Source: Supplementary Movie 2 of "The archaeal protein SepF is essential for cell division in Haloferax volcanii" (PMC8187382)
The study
The authors examine a putative archaeal homolog of SepF, a protein that in some bacteria anchors the tubulin homolog FtsZ to the membrane. They use the halophilic archaeon H. volcanii, which has two FtsZ proteins, and ask where SepF is located, what it binds and what it does in the cell.

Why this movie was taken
It follows live cells of strain HTQ239, in which the native sepF promoter has been replaced by a tryptophan-inducible one, so that SepF is depleted when tryptophan is absent. Cells were placed on an agarose nutrition pad without tryptophan and kept at 45 °C on an inverted microscope. The single panel is a greyscale transmitted-light view (it looks like phase contrast, though the paper does not say so); there is no fluorescent marker. One image was taken every 15 min; the clock printed at top left runs from 00:00 h to 16:00 h (65 frames). Scale bar (black, bottom right) 4 µm. No untreated control is shown in this file.

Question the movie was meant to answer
What happens to the size, shape and division of individual cells over time as SepF is depleted?

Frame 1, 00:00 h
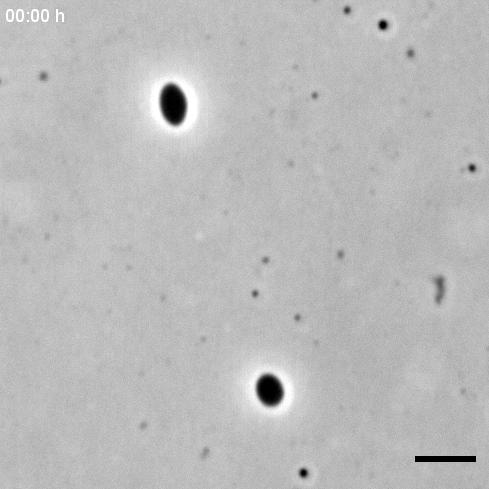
Two *Haloferax volcanii* cells are starting an experiment in which their supply of SepF is cut off. This archaeon has no peptidoglycan wall; a glycoprotein S-layer covers its membrane, so the envelope is fairly pliable. In other work, H. volcanii grows and then divides at midcell, where FtsZ1 and FtsZ2 polymerise into a ring and both contribute to division. FtsZ has no membrane anchor of its own, and in some bacteria SepF supplies one. If archaeal SepF does the same job, cells that lose it should keep making mass but fail to constrict. Without tryptophan the sepF promoter should be off, so SepF already present can only be diluted by growth or degraded; any effect should therefore come with a delay.

At the start both cells look normal in size and shape. One is an ellipsoid about 2.8 µm long and 1.8 µm wide, the other is rounder at about 2.2 by 1.8 µm, and the difference may reflect different stages of the cell cycle. Neither has a midcell constriction. Both are uniformly dense and smooth-edged, as expected of intact cells. SepF itself cannot be seen, so its level must be inferred from how the cells grow and divide.

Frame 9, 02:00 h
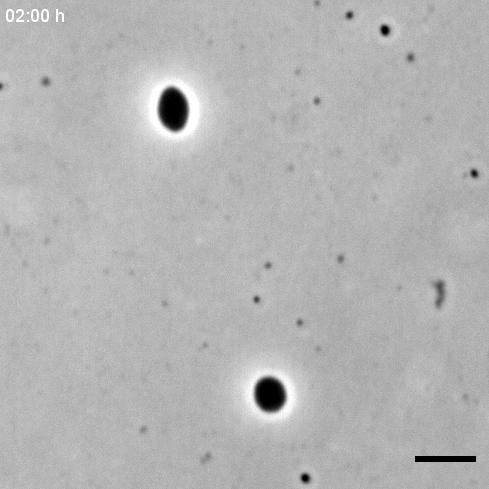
Both cells are growing, but slowly, and neither has tried to divide. Each has gained roughly a fifth to a quarter in projected area over two hours. The gain is gradual and proportionally greater in width than in length: the ellipsoid is now about 3.0 by 2.0 µm and its neighbour about 2.4 by 2.1 µm, so both have become a little rounder. This suggests that envelope is being added around the sides as well as along the long axis, although some flattening under the pad could also widen the outline.

In aerated liquid culture H. volcanii is reported to double in roughly 4 to 4.5 hours (PMC3017900). Area here is doubling more slowly, at roughly 5 to 7 hours, so these cells are probably still adapting to the pad. With so little growth, dilution alone would have removed only a modest share of their SepF. The absence of a midcell constriction therefore cannot yet be blamed on depletion; the cells may simply not have reached division size. Their dense, smooth outlines indicate that they remain intact.

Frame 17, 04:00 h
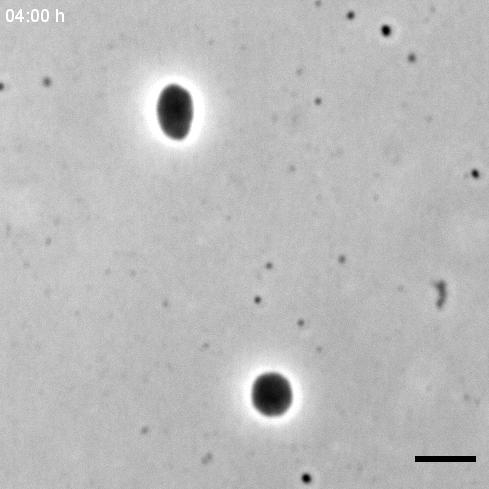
Both cells have moved into faster growth, yet neither is dividing. Projected area rose by roughly 40% in the ellipsoid and nearly 60% in its neighbour, about twice the earlier rate, which fits recovery from adaptation to the pad. The ellipsoid now gains more in length than width (about 3.8 by 2.4 µm) and has become lopsided, with an angular shoulder and one end narrower. That asymmetry suggests uneven envelope expansion in a pliable cell; it is not a midcell constriction. The rounder cell widens about equally in all directions, to about 3.0 by 2.7 µm.

Both interiors have gradually become less dense optically, so the cells are probably flattening or their cytoplasm is becoming more dilute, and area may overstate the gain in mass.

Area has now nearly doubled since the start, so growth could have roughly halved SepF. Division might be expected about now, making its absence suggestive, but without a control it could still be ordinary delay.

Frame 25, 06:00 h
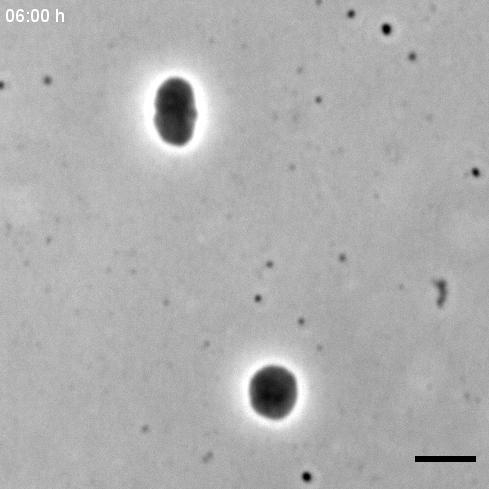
The ellipsoidal cell may now be starting to divide at midcell, but its envelope is deforming unevenly and has not closed into a constriction. One flank first becomes angular near the middle, and over the last hour this sharpens into a small knob with shallow dents on either side, while the opposite flank gains a slight notch. One guess is a division site still recruiting some FtsZ-based machinery but unable to pull the envelope inward evenly; local envelope growth could also make the knob. Neither FtsZ nor SepF is visible.

Growth continues, with area rising by roughly 35–45% in each cell, to about 4.6 by 2.8 µm in the ellipsoid and 3.6 by 3.2 µm in its neighbour, which shows no furrow. Both are now about 2.5–3 times their starting area, still undivided, and paler inside. Mass gain has apparently uncoupled from division, as expected if diluted SepF is limiting, although without a control slow division on the pad remains possible.

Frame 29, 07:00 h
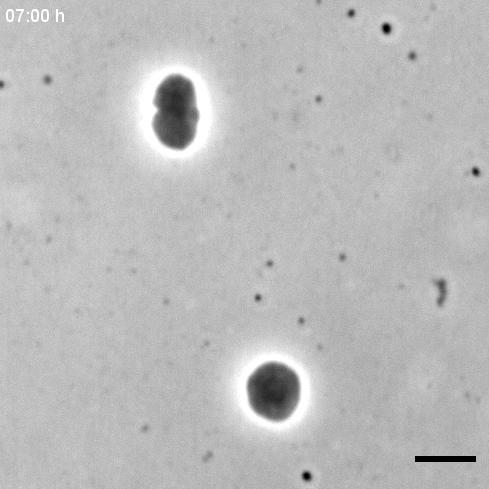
The ellipsoidal cell now has a real but one-sided furrow at midcell. The notch deepens steadily over the hour into a distinct cleft, while the knob persists on the opposite flank at nearly the same level, so the two may mark one division site, although a knob bulges out rather than in. The cell is hardly narrower across that site, about 2.7–2.8 µm throughout. Much of the cleft's depth therefore seems to come from the two halves swelling around a restrained patch of envelope, rather than from a ring pulling inward. A partial or poorly anchored FtsZ assembly could do this, which would fit falling SepF, but uneven envelope growth alone could too. One-sidedness is not abnormal in itself: in the paper's other movie a SepF-GFP cell also furrows first from one flank, but its furrow reaches the other flank within about an hour.

Biosynthesis has not slowed to match. Both cells gain roughly 15–25% in area, close to their earlier rate, reaching about 5.1 by 3.0 µm and 4.1 by 3.5 µm, and their interiors pale a little further. The rounder cell becomes slightly angular but still forms no furrow.

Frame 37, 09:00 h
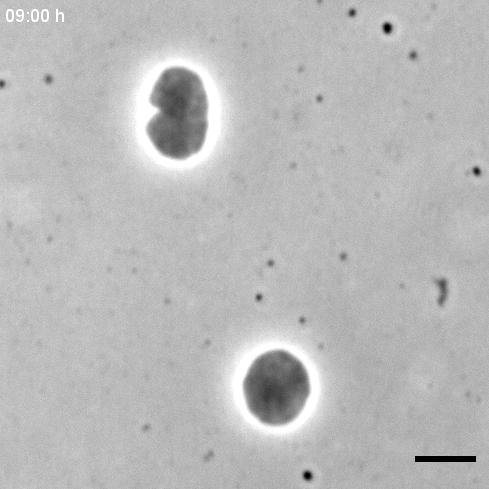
The ellipsoidal cell is growing past its division attempt. Its cleft deepens to roughly three-quarters of a micrometre, but the cleft tip stays almost fixed while both lobes swell around it, and the cell widens across that site from about 2.8 to 3.2 µm. The envelope thus seems locally restrained rather than drawn inward. The opposite knob flattens into a smooth flank by about 08:15, which argues against knob and cleft marking one division site. A remnant division assembly on one side, too poorly anchored to complete a ring, could explain the cleft; so could slow local envelope growth.

Growth does not wait for division: projected area rises by roughly 55–60% in each cell, to about 6.1 by 4.1 µm and 5.0 by 4.4 µm, some five times the starting areas. The rounder cell still has no furrow. Both interiors become paler and mottled, probably through flattening and uneven contents, so mass may lag area. Five-fold growth without one division makes ordinary delay less convincing and fits SepF dilution.

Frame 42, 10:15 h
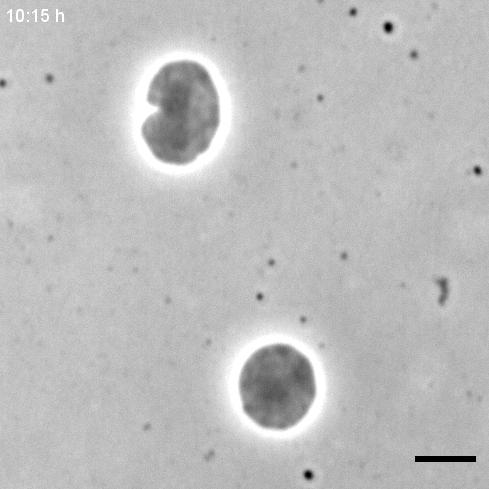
The ellipsoidal cell's division site has stalled while the rest of the cell keeps expanding. The cleft tip barely moves and the cleft deepens only slightly, but the opposite flank bulges steadily outward by about 0.7 µm, so the cell thickens across the site from about 3.2 to 4.1 µm and becomes kidney-shaped. Envelope expansion is evidently outpacing any inward pull. The persistent restraint could be a one-sided, poorly anchored division assembly or simply a patch of slow-growing envelope.

The bulging flank is paler than the band beside the cleft, probably because the cell is thinner there. A small dent forms low on that flank, away from the cleft, and is too shallow to call a new division site.

Growth remains brisk: projected area rises by about 40% here and 30% in the rounder cell, which reaches 5.7 by 5.0 µm without a furrow. Both cells now have about seven times their starting area. If no new SepF is made, dilution alone should have lowered its concentration severely, consistent with blocked division but not blocked biosynthesis.

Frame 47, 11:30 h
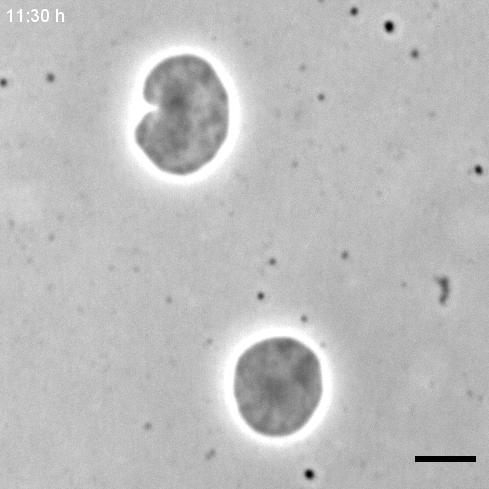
Both cells keep growing at an unhindered pace with division still blocked. Projected area rises steadily by about 35-40%, a doubling time of roughly 2.5-3 h. That is faster than the 4 to 4.5 h or so reported for liquid culture (PMC3017900), although flattening could inflate area relative to mass. The ellipsoidal cell reaches about 7.9 by 6.1 µm and its neighbour 6.6 by 5.8 µm, each nine to ten times its starting area. Without new synthesis, SepF could be diluted to about a tenth, or somewhat less if thinning makes area overstate volume.

The cleft deepens from about 0.9 to 1.3 µm, but again its tip stays put while the flanking lobes swell past it and the cell thickens across the site from about 4.0 to 4.6 µm. Restraint without inward pull remains the simpler reading. The small dent on the opposite flank smooths out by 11:30, so it was a transient envelope irregularity.

Contents become patchier, with a dense spot persisting beside the cleft where the cell lay at the start, probably thicker or more concentrated cytoplasm. The rounder cell has a fainter dense patch over its own starting position; it turns slightly angular and still has no furrow.

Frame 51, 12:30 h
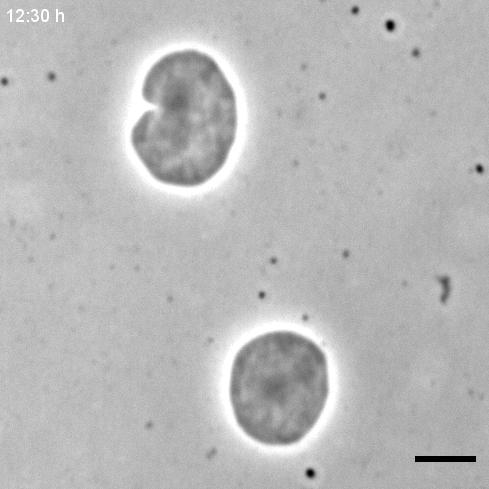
Growth in both cells continues without any visible slowdown, while division stays blocked. Projected area rises gradually by 25-30% in the hour, a doubling time still close to 3 h. The ellipsoidal cell reaches about 9.0 by 6.9 µm and its neighbour 7.5 by 6.5 µm, around twelve times their starting areas. Losing SepF seems to leave biosynthesis and envelope supply largely intact.

The ellipsoidal cell's cleft does not advance: its tip stays fixed while the cell thickens across the site from about 4.6 to 5.2 µm. Growth is now uneven around it, since the lobe nearer the other cell extends by about 0.8 µm and the opposite lobe by only 0.2-0.3 µm. A site that formed near midcell is thus being left off-centre, as expected of a passive, slow-growing patch or a stalled division remnant.

Pale areas spread through the larger lobe, probably from thinning, while the dense spot beside the cleft persists. The rounder cell has no furrow.

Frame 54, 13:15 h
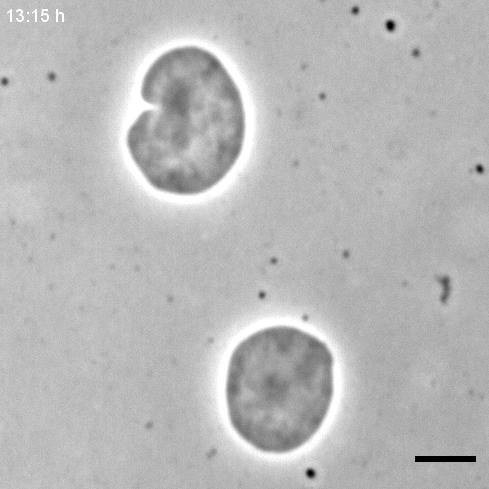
Both cells are still turning growth into size rather than offspring. Projected area rises steadily by about 20% in each over 45 minutes, still a doubling time near 3 h. The ellipsoidal cell reaches about 9.7 by 7.7 µm and its neighbour 8.3 by 7.0 µm, roughly fourteen to fifteen times their starting areas. Such similar growth in a cell with a cleft and one without suggests that the stalled site does little to hold back overall expansion.

The cleft tip again stays fixed while the opposite flank moves out by about 0.5 µm, so the cell thickens there to about 5.7 µm. The lobe nearer the other cell still expands faster. The dense contents beside the cleft do not travel with this growth: they keep their size and stay where the cell lay at the start, with a fainter tail along the long axis. They could be a thicker or pad-attached part of the cell, or clustered DNA or cytoplasm; the movie does not say which.

The rounder cell's shoulder sharpens and the flank beside it flattens. A faint pad particle touches the shoulder between 13:00 and 13:15, so contact may add to uneven envelope expansion; this is not a furrow.

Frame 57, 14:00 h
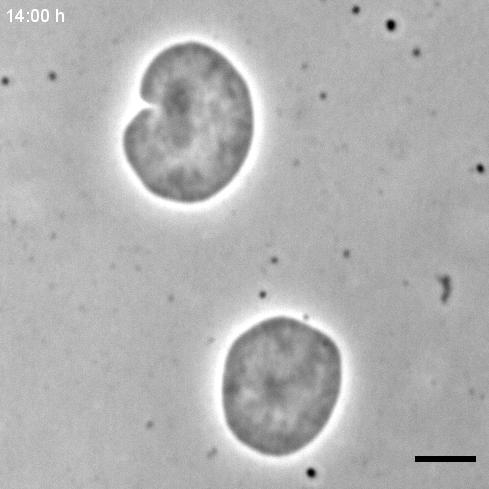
Both cells are still adding biomass without dividing, and 14 hours without inducer have not visibly slowed them. Projected area rises steadily by about 20% in 45 minutes, a doubling time of about 2.5-3 h, reaching about 10.5 by 8.5 µm in the cleft-bearing cell and 9.2 by 7.9 µm in its neighbour. Each now covers roughly 17-19 times its starting area, so by dilution alone SepF should be scarce. Their smooth outlines show that the envelope keeps pace with this swelling without rupturing.

The cleft tip still does not advance, while the opposite flank moves out by about 0.6 µm, so thickness there reaches about 6.3 µm. The dense contents beside the cleft keep their place and size, as does the fainter patch over the rounder cell's starting position, while the cells enlarge around them.

The rounder cell expands mainly on its shouldered flank and toward the other cell. The shoulder becomes blunter and spreads past the faint pad particle without forming a dent, which fits uneven envelope growth rather than a developing division site.

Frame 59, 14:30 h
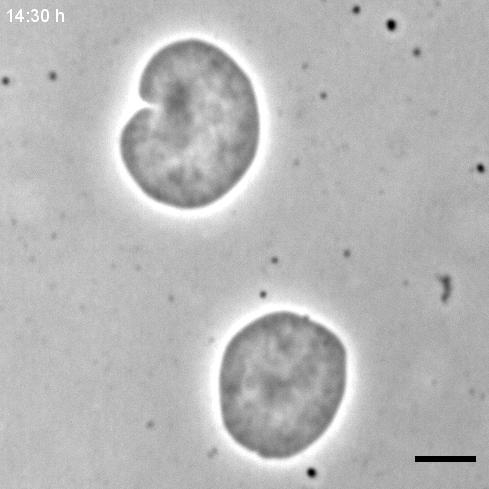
Both cells continue converting growth into size at an unchanged pace, with division still blocked. Projected area rises by about 13-14% in each over half an hour, a doubling time still near 2.7 h. The cleft-bearing cell reaches about 11.1 by 9.1 µm and its neighbour 9.6 by 8.3 µm, each roughly twenty times its starting area. Matching rates in the two cells again argue that what fails is division rather than metabolism or envelope synthesis.

The cleft tip stays fixed while the opposite flank moves out by about 0.4 µm, making the cell about 6.7 µm thick there. The dense contents beside the cleft again stay in place, so they do not flow with the expanding cytoplasm.

The rounder cell's shoulder sharpens slightly again, and a tiny step appears on the flank farthest from the other cell, too shallow to call a furrow. The small bump facing the other cell is not a bud: the expanding envelope has reached a particle already lying there.

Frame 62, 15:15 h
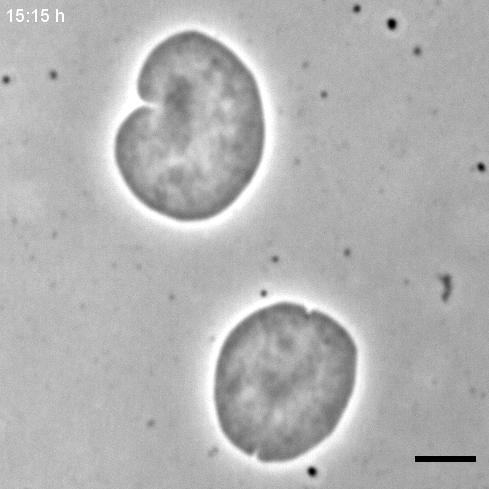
The rounder cell's envelope is now held back at two points on nearly opposite flanks, so that two small notches line up through the cell's middle, but only one of them could plausibly be a division site. The step on the far flank deepens from 14:45, and no particle is visible there. The dent facing the other cell follows from 15:00 exactly where the envelope met the pad particle, and the particle is still seen as a dark speck at the dent's tip, so it has probably pinned the envelope. At 15:15 each notch is only about 0.3-0.5 µm deep, and the distance between their tips barely changes (roughly 9.5 to 9.7 µm) while the envelope grows outward around them. The far notch could be a late, poorly anchored FtsZ assembly or a local envelope weakness; FtsZ is not visible, and there is no active constriction. The apparent pairing is therefore weak evidence for a division plane.

Growth does not slacken: projected area rises by about 20%, to about 12.5 by 9.8 µm and 10.5 by 9.3 µm, roughly 24-26 times the starting areas. The older cleft remains stalled as its opposite flank moves out by about 0.4 µm.

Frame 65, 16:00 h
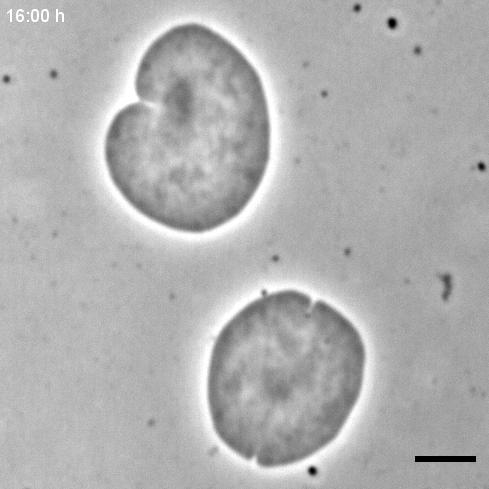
Both cells end the movie still growing and undivided, the outcome expected if SepF is needed for division but not growth. Projected area rises steadily by about 20%, to about 13.7 by 10.8 µm and 11.6 by 10.3 µm, nearly thirty times the starting areas. That equals almost five doublings with no daughter cells, although flattening may exaggerate the gain, and only a control could rule out an effect of the pad.

The rounder cell's paired notches persist, and the one facing the other cell deepens into a narrow slit. Their tips move no closer (roughly 10 µm apart), so the envelope is growing around them rather than being pulled in. The pad particle stays at the slit's tip as the two sides grow past it, which supports pinning there. Pinning is not automatic, however: the cell passed over a fainter particle earlier without a dent, and another, reached at 16:00, makes none so far. The far notch remains unexplained.

The older cleft tip also stays fixed, consistent with a division site that never becomes productive but equally with a local anchorage. The dense contents beside it still mark where the cell lay at the start.

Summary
SepF probably links archaeal FtsZ to the membrane, as it does in another archaeon, *Methanobrevibacter smithii* (PMC8178401), so that a midcell ring can pull the pliable envelope inward. With its promoter uninduced, growth should dilute SepF. Two initially normal *H. volcanii* cells (about 2.8 by 1.8 and 2.2 by 1.8 µm) grew slowly until about 02:00, then faster, and later doubled their projected area every 2.5–3 h. Neither divided. By 16:00 they reached about 13.7 by 10.8 and 11.6 by 10.3 µm, nearly thirty times their starting areas. Their interiors paled, probably because they flattened, so area may overstate mass. The ellipsoidal cell formed irregularities near midcell by 06:00 and a one-sided cleft by 07:00. The cleft deepened because the lobes grew past its tip, while the cell thickened across the site from 2.8 µm (07:00) to 6.7 µm (14:30). The rounder cell stayed unfurrowed until two opposed notches appeared around 15:00, one of them at a pad particle; these did not close. Neither cell visibly lysed or slowed late in the movie.

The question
Under SepF depletion, individual cells became giant, broad and irregular, but kept growing and never divided. The descriptive answer is clear: 00:00 to 16:00 shows the size change, 07:00 to 14:30 shows a cleft that does not constrict the cell, and 15:15 to 16:00 shows late notches that also fail to close. In the paper's other movie, two H26 cells with SepF-GFP, each about 4 µm long at the start, furrowed at their SepF bands within about an hour and by 15:00 had each founded a cluster of more than twenty small cells. That makes a general inability to divide on a pad unlikely, but strain, tag and perhaps medium differ, so it is not a matched control. The cause is therefore only partly answered. Almost five area doublings without division fit loss of SepF-dependent division. However, the movie follows two cells, has no tryptophan-fed control on the same pad, and shows neither SepF nor FtsZ. It cannot say when SepF became limiting or which division step failed.

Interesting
1. The older cleft's tip stays nearly stationary relative to the pad particles while the cell expands away from it. It could be a stalled division assembly, slow-growing envelope or attachment to the pad. Starting from one flank is not itself abnormal, since a SepF-GFP cell in the other movie does so and then furrows from both flanks; the failure to progress is. I am confident there is no net constriction, but not of the cause. Imaging tagged FtsZ1 and FtsZ2 together with labelled S-layer would separate these.

2. The rounder cell's notches face each other, suggesting a division plane. Yet the inner slit's tip lies on a pad particle that sat there from the start, so pinning is likely there. The far notch has no visible particle. A fainter particle was passed over around 13:15 without a dent and another touched at 16:00 made none, so contact alone is not enough. Particle-free microfluidics with labelled FtsZ would test this.

3. In each cell a dense patch stays over the place where the cell lay at the start while the envelope spreads away. It is plainly off-centre beside the cleft from about 09:00 and fainter near the centre of the rounder cell. It could be a thicker or pad-attached part of the cell, DNA or clustered cytoplasm; I am unsure which. A DNA stain with three-dimensional imaging would distinguish them.

